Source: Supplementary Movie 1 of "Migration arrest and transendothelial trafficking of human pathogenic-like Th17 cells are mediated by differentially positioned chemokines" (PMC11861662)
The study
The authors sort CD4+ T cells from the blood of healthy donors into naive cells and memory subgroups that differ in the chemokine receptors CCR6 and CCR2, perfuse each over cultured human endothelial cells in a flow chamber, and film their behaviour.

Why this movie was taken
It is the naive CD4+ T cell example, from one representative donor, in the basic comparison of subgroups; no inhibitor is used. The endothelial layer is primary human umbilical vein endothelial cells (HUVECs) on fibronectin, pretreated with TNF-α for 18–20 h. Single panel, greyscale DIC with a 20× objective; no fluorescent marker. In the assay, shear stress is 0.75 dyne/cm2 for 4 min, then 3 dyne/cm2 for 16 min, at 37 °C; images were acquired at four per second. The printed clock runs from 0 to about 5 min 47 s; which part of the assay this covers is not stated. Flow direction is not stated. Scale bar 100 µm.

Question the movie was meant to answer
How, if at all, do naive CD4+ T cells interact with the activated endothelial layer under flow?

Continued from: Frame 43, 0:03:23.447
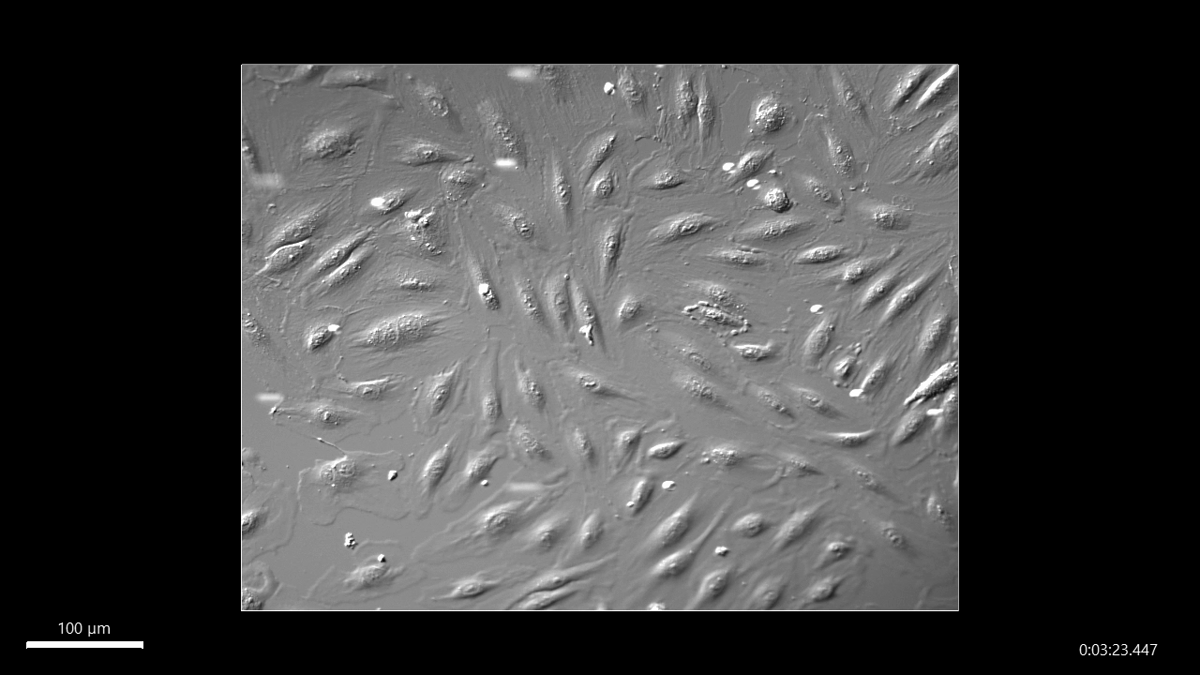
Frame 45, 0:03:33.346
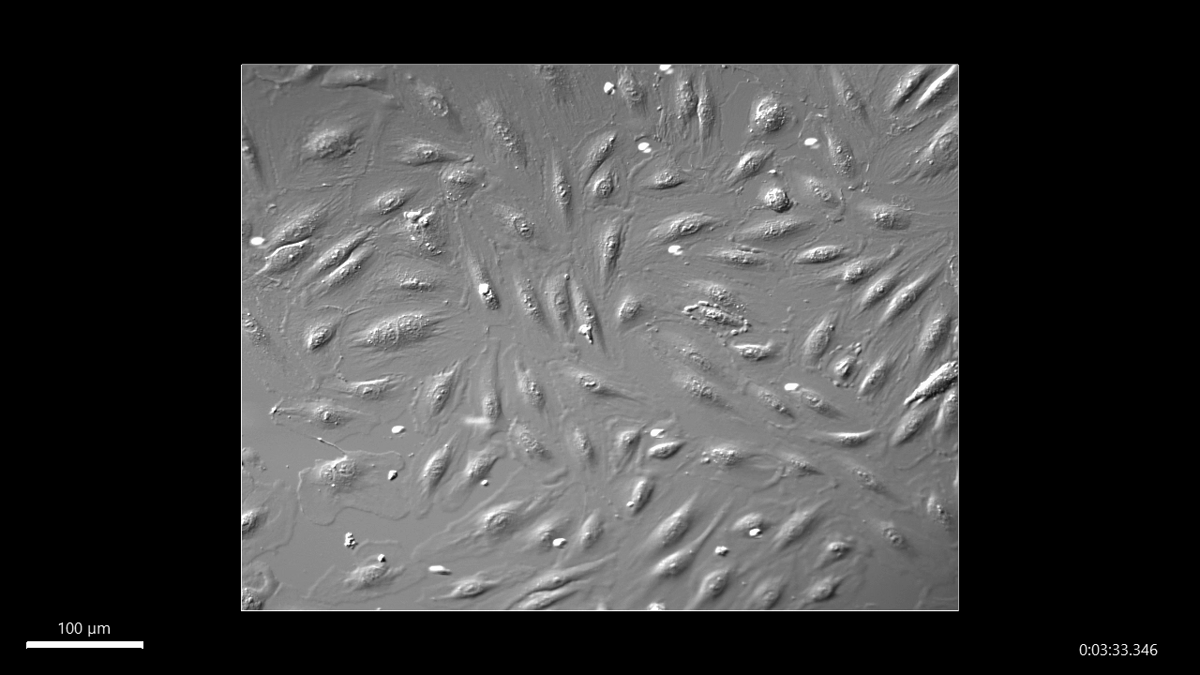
Naive T cells still touch down frequently and let go, with no gain in capture. The mobile cells at 3:23 had left their positions by 3:28, when about a dozen compact cells lay at new sites, several around the large, granular HUVEC on the side of the lymphocyte held on the tapered cell. Nearly all of these had gone by 3:33, replaced by about eleven others. Fewer are smeared than at 3:23, so more are probably moving slowly near the wall through weak tethers, rolling or drift, yet this has not produced arrest.

The lymphocyte on the tapered HUVEC, held for about 128 s, reaches its greatest spread around 3:28, about twice its rounded area, and its side arm then fills out as the body begins to shift toward it. The second held cell remains elongated beside the granular HUVEC. The HUVECs show no clear change.

A T cell about 25 µm from the first held cell at 3:28 had gone by 3:33, so its neighbourhood is not visibly retaining others. That fits capture limited by the individual T cell, or by a very small patch of ligand.

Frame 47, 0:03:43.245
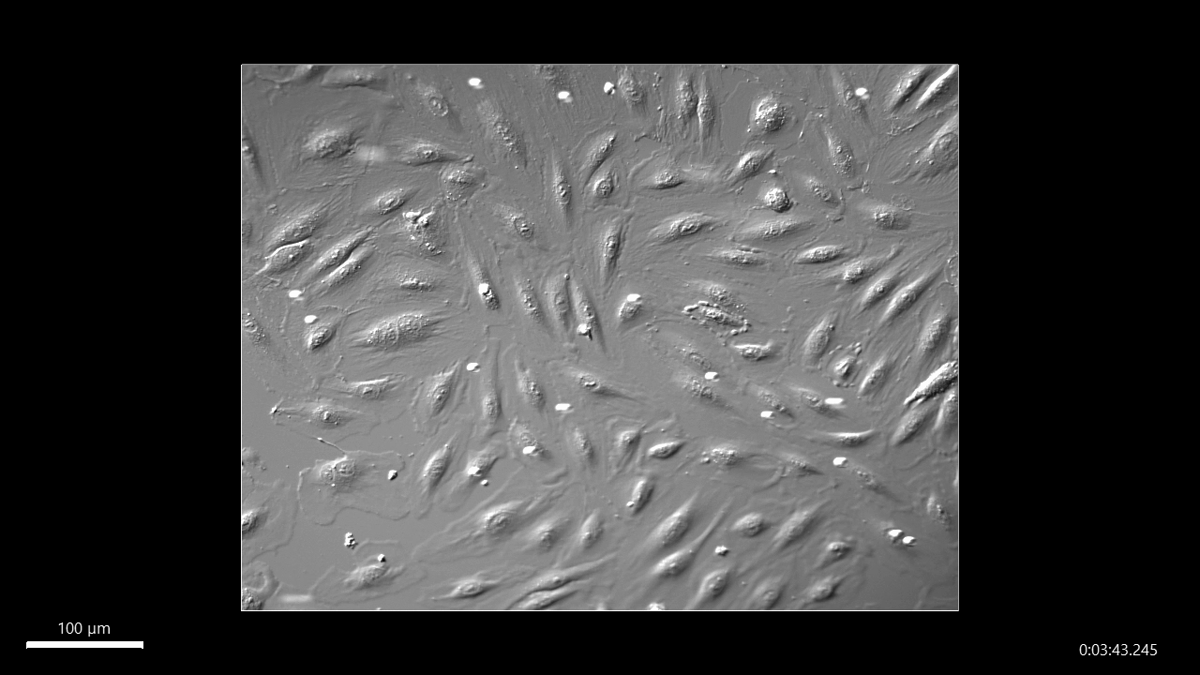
Naive T cells continue to contact the endothelium and let go, and the latest large group has yet to be tested. The mobile cells at 3:33 had left by 3:38, when about a dozen others lay mostly along one side of the layer and few lay in the middle. By 3:43 about sixteen compact cells are scattered over the HUVECs. Such patchiness probably reflects uneven delivery, since the endothelium looks unchanged.

A T cell next to an oval HUVEC at 3:38 is followed at 3:43 by one about 11 µm away, but the shift runs mainly across the flow axis. Rolling should follow the flow, and T cell crawling is normally far slower, so this is probably a second cell.

The lymphocyte on the tapered HUVEC, held for about 138 s, now appears to crawl: most of its body has moved into the former side arm, the long arm is shortening behind it, and its centre has shifted about 2 µm in 10 s. This sequence of extension and then transfer of the body fits active movement better than pushing by flow. The second held cell stays stretched along the granular HUVEC. The other bright bodies that keep their places, including one near the field's edge, were present at clock zero and are not new arrests.

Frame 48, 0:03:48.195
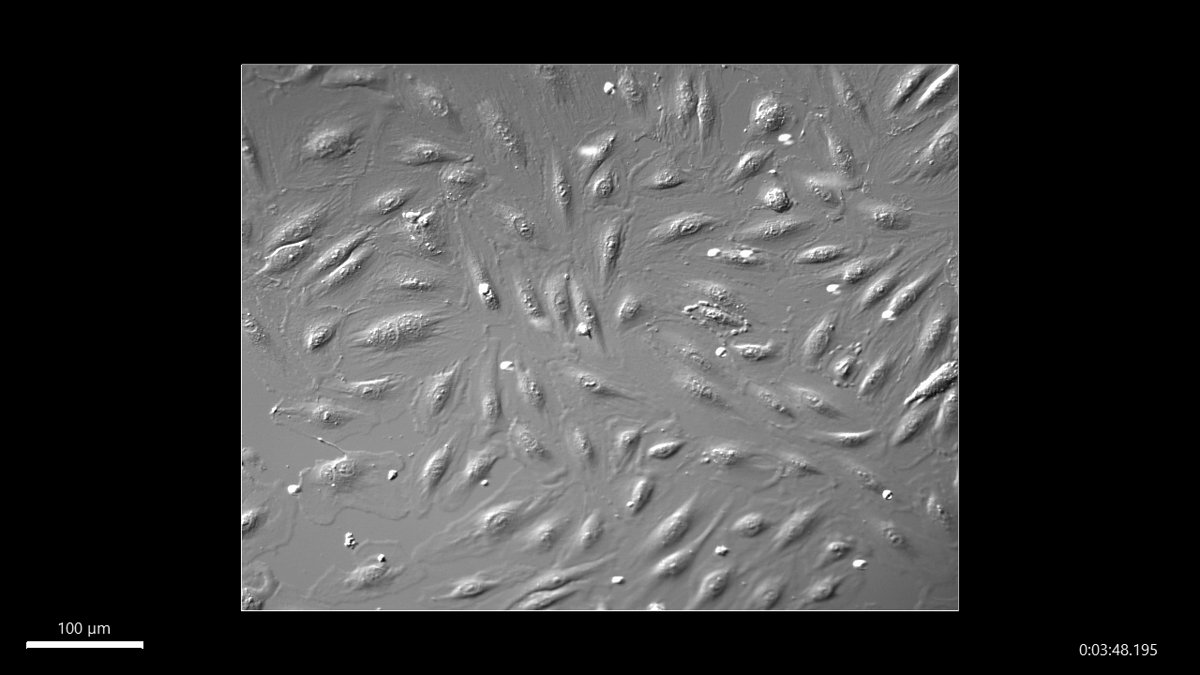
Naive T cells have again failed to hold: the roughly sixteen scattered over the endothelium at 3:43, including one on the small oval HUVEC, have left by 3:48, and about a dozen others occupy new sites. Two lie over the same spindle HUVEC, in line with the flow axis.

Shape helps separate bound from unbound cells. Most mobile cells at 3:43 were drawn out along the flow axis, so they probably travelled several micrometres during the exposure, which favours near-wall transport or very brief contacts. At 3:48, a round, sharp T cell beside the thick edge of a HUVEC and another lower in the layer look nearly stationary, making them better candidates for tethers, though still untested.

The lymphocyte on the tapered HUVEC, held for about 143 s, continues its slow shift and keeps drawing in its trailing arm. The second held cell remains elongated on the granular HUVEC. These two stay the only captures, since the other steady bright bodies among the HUVECs have been there from the start.

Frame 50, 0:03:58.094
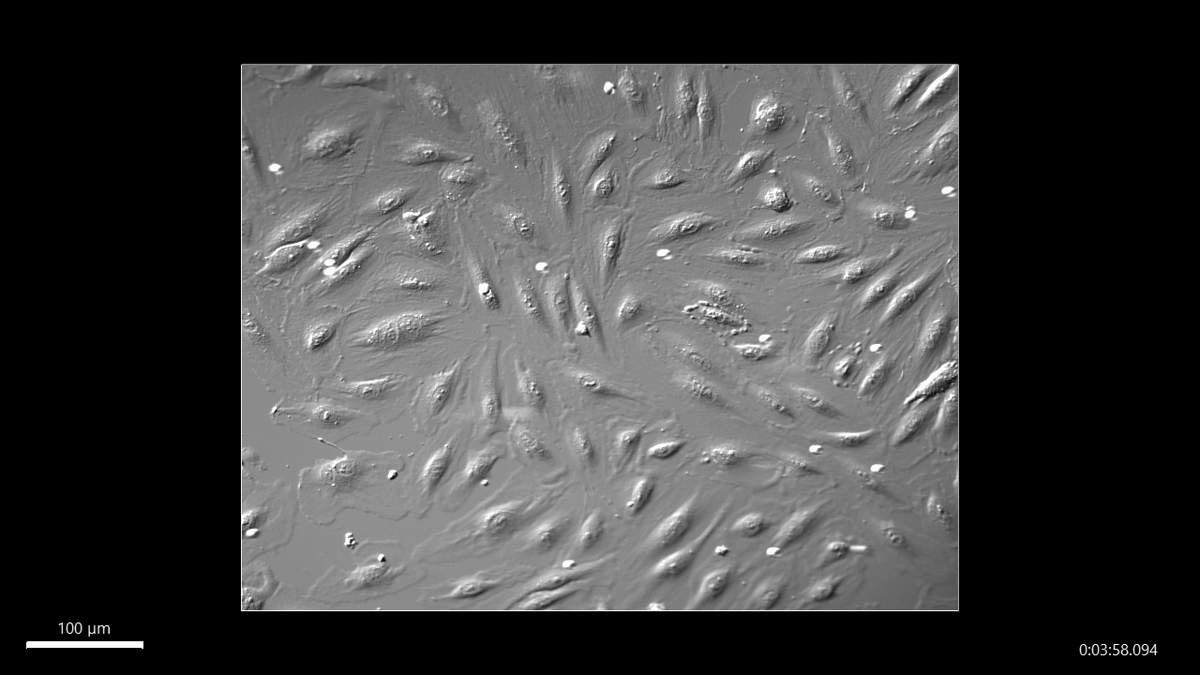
Naive T cells arrive in greater numbers, yet the endothelium still does not retain them. Both round, sharp lymphocytes singled out at 3:48 as better tether candidates had gone by 3:53, so any bonds they formed were brief; a sharp outline shows slow movement at that moment, not arrest. A different T cell lies over the same thick-edged HUVEC at 3:58. About twenty mobile cells at 3:53, many slightly stretched along the flow axis, had given way to roughly sixteen at other sites by 3:58, including a close pair over a spindle HUVEC.

A T cell stopped or passing about 20 µm from the held lymphocyte at 3:53 had also left, again showing no wider sticky patch there. That lymphocyte, now held for about 153 s on the tapered HUVEC, has moved its centre about 6 µm in the past 40 s, close to 9 µm/min, and has become more compact as its trailing arm shortened. That pace fits slow T cell crawling. The second held cell stays stretched on the granular HUVEC, and its free end is thickening. The HUVECs look unchanged.

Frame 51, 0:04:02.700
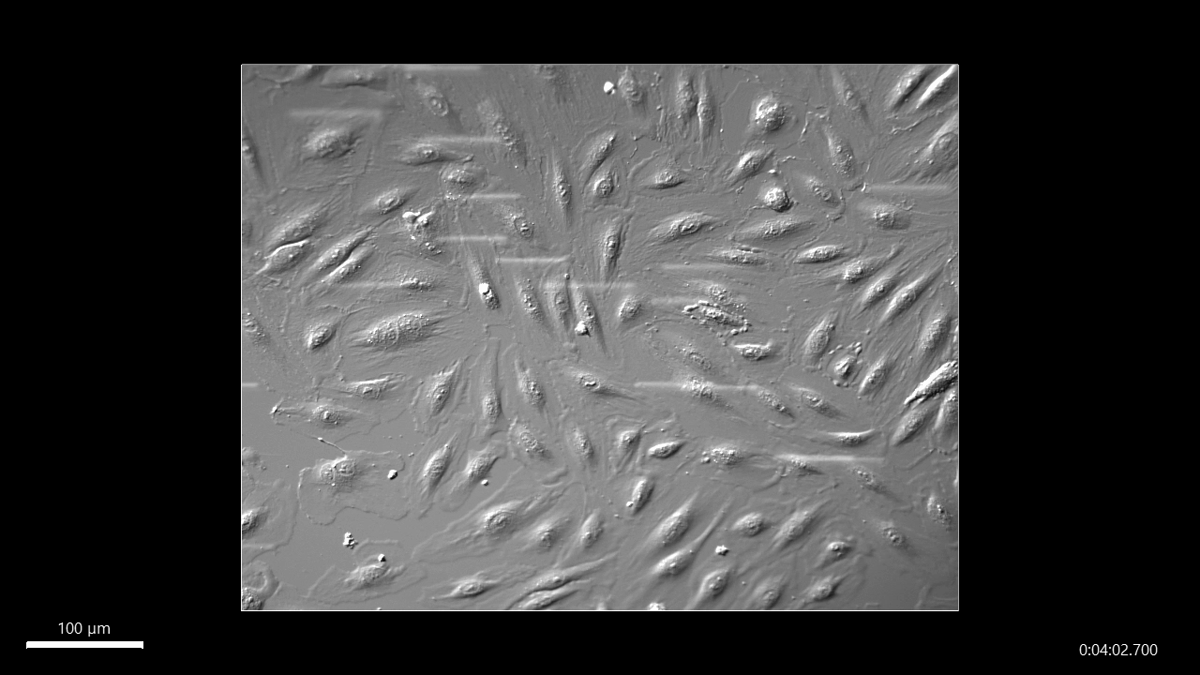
Flow over the endothelium has abruptly strengthened, and naive T cells now sweep past instead of lingering. The roughly sixteen compact cells at 3:58 have gone. At 4:02 about a dozen parallel streaks replace them, mostly 60–100 µm long, where mobile cells had been only about 12 µm. This timing fits the planned step from 0.75 to 3 dyne/cm2 at 4 min, if the clock started with the assay. Travel during the exposure grows far more than the fourfold rise in shear, so the cells probably also ride higher in the stream, or had earlier been held back by brief wall contacts that they no longer make; a pump surge is possible too. Faster passage leaves receptors less time to bind, while drag breaks weak bonds sooner.

The lymphocyte on the tapered HUVEC, now held for about 158 s, stays attached at the site it had crawled to, irregular but more compact than at its widest. The second held cell, along the granular HUVEC, also stays. Both have survived the first seconds of stronger flow, as expected of integrin-bound cells. The HUVECs remain attached and unchanged.

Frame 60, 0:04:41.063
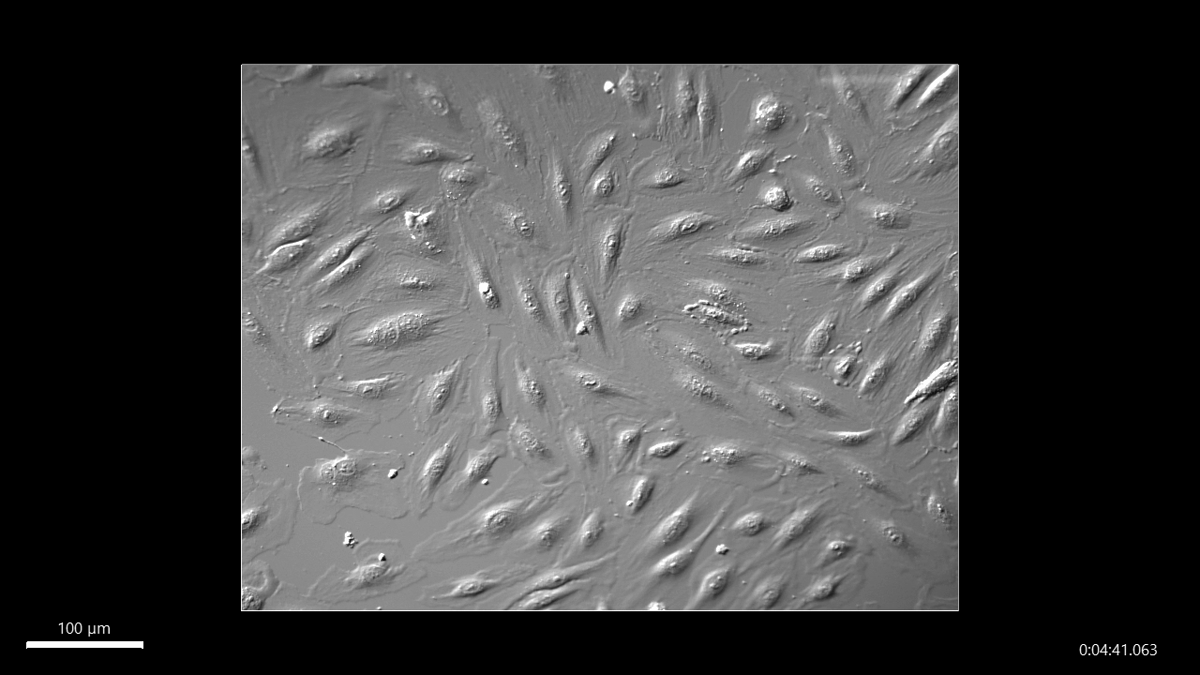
Naive T cells have almost disappeared from the flow over the endothelium, leaving no newly arrested cells behind. The crowd of streaks at 4:02 had thinned to a few by 4:07, and only occasional streaks follow, including one near the edge of the field at 4:41. Faster flow alone should have kept bringing streaks, so the cell supply has probably fallen sharply, perhaps because cell-free medium now follows the cells. Fast or high cells can still be missed between samples.

This makes the yield of the low-shear period clear: many contacts, but only two cells retained. Both have withstood nearly 40 s of stronger flow. The lymphocyte on the tapered HUVEC, held for about 195 s, stops travelling and draws its remaining arm into a compact wedge about 14 µm long, so crawling has paused. The second cell, on the granular HUVEC, thickens at its free end, which bends over the HUVEC's flank. Part of the softening around 4:11–4:24 is a brief loss of focus, but the shapes differ after it recovers. The HUVECs stay attached and unaligned, as expected, because endothelial alignment to shear generally takes hours.

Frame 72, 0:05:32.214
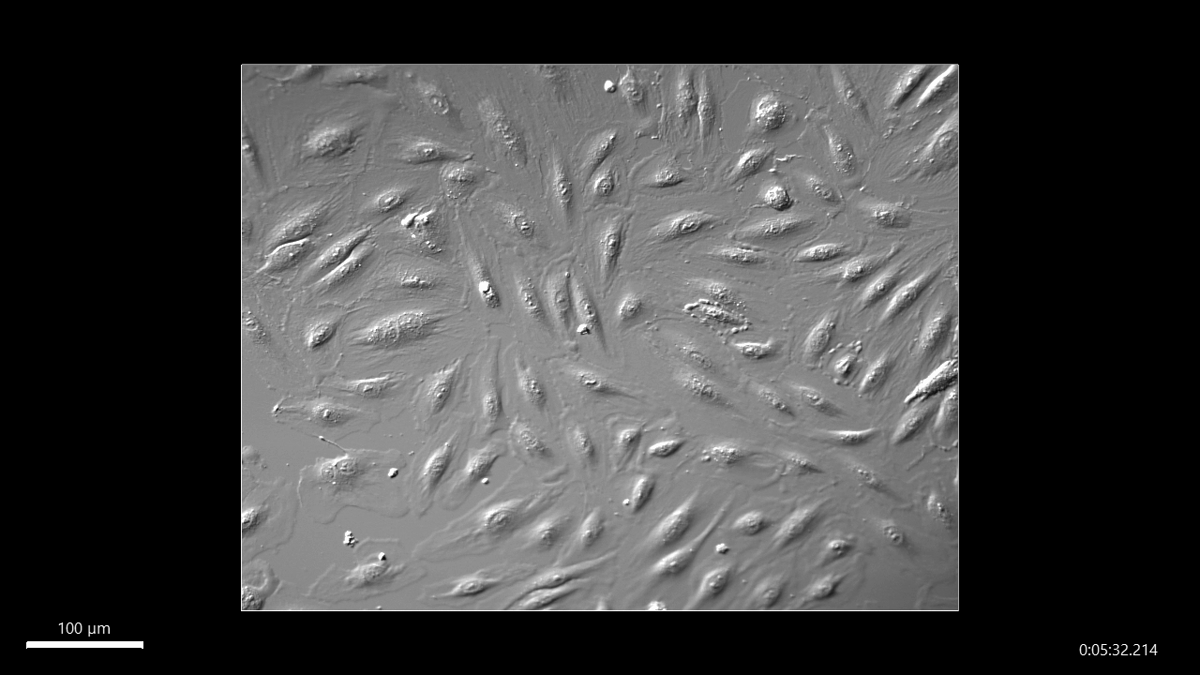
The two captured naive T cells still resist the stronger flow and keep remodelling, but neither visibly crosses the layer. The lymphocyte on the tapered HUVEC has been held for about 246 s, the last 90 s under what is probably 3 dyne/cm². Its footprint shrinks by about a fifth, its centre shifts only 1–2 µm, and a darker centre appears. It may be rounding up, or part of it may be slipping under an endothelial edge; transmitted light cannot separate these. The second cell, which lay bent over the flank of the granular HUVEC, swings its free end around and straightens again, so it is probably still motile, although flow could be moving a loosely attached end.

Single streaks cross the layer up to about 5:06. From about 5:28, several fainter and longer streaks appear, some near 200 µm. They are probably T cells carried faster and higher above the endothelium, so some supply has returned, but it passes too far from the wall to touch it. The bright body on the nearby spindle HUVEC and most HUVECs are unchanged.

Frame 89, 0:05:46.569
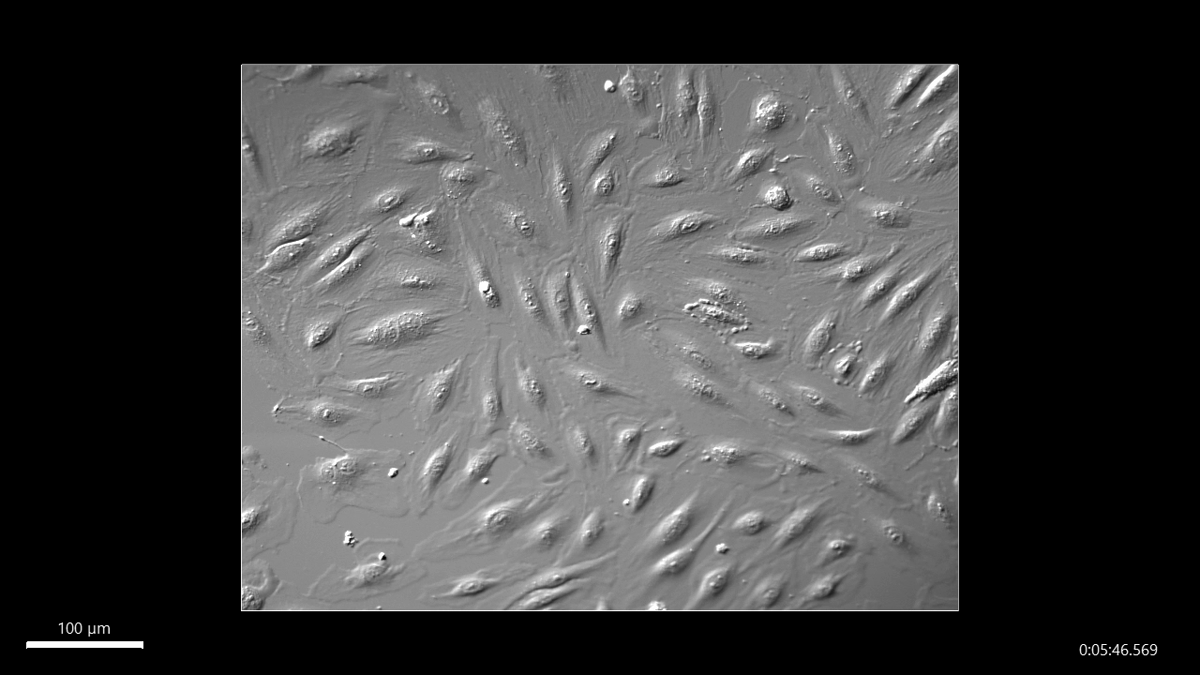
The two captured T cells stay attached to the end of this interval, and no naive T cell is clearly seen entering or crossing the endothelium. The lymphocyte on the tapered HUVEC has now been held for about 260 s, over 100 s of it in the stronger flow; it is compact with a dark centre and hardly travels. The second cell stretches further along the granular HUVEC, with a thick end leading away from it. Cells are still passing: several faint streaks, many 130–270 µm long, cross at 5:45 and three or four appear in each image near 5:46. They are blurred and long, so they run high and fast above the wall, and none stops.

Over the whole movie, naive cells touched the TNF-α-treated layer often but almost all were carried away, leaving two firmly attached, both of which spread and at least one of which appeared to crawl. The main limit is therefore capture and arrest, probably because few naive cells carry enough selectin ligand or receive enough chemokine signal to activate integrins; DIC shows neither. About 14 min of the assay remain unseen if the clock started with it, so late crossing cannot be excluded.

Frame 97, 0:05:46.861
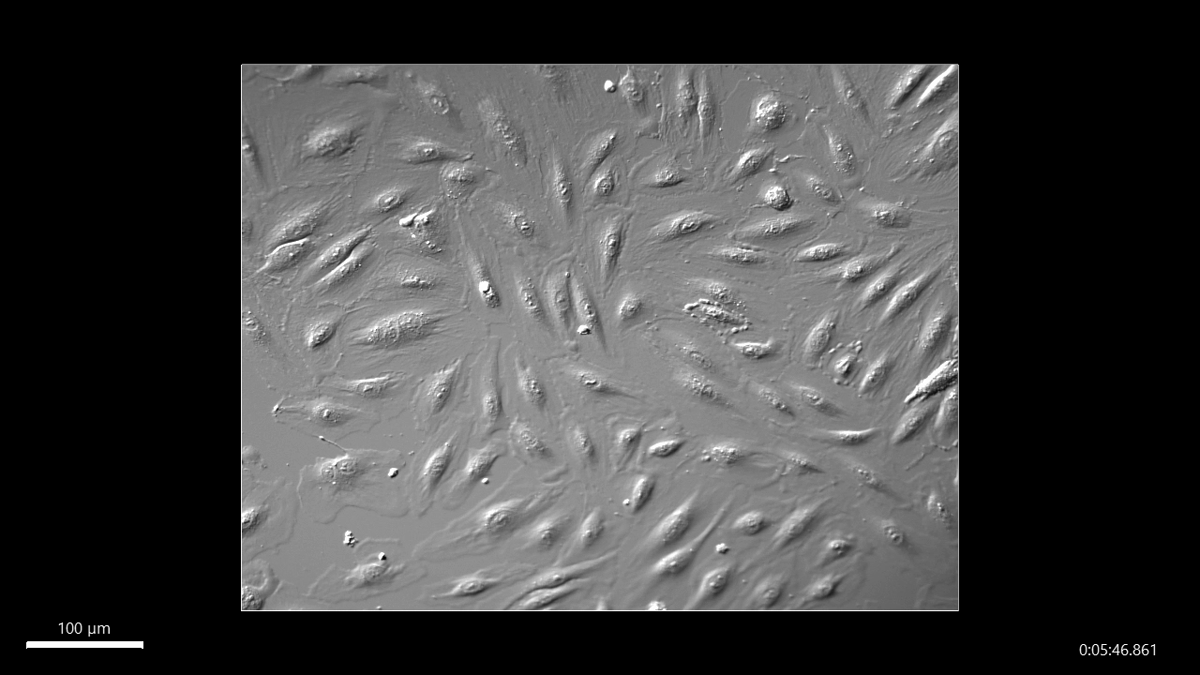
Cells are still being carried over the endothelium in this last 0.3 s, but none touches down. Faint bands seen at 5:46.6, some over the smooth area near the field's edge, are gone a quarter of a second later and replaced by others elsewhere. That turnover fits fast cells well above the layer, probably T cells, rather than background flicker; at this speed and height they have little chance to bind.

The two captured lymphocytes hold the same sites and outlines, as expected of firm attachment. The interval is far too short to test crawling, which at several micrometres per minute would shift a T cell by well under 0.1 µm. It could reveal slow rolling or a cell breaking free, and neither is seen. The HUVECs do not change. The movie therefore ends with rare firm attachment by two naive T cells, which have spread but not visibly crossed.

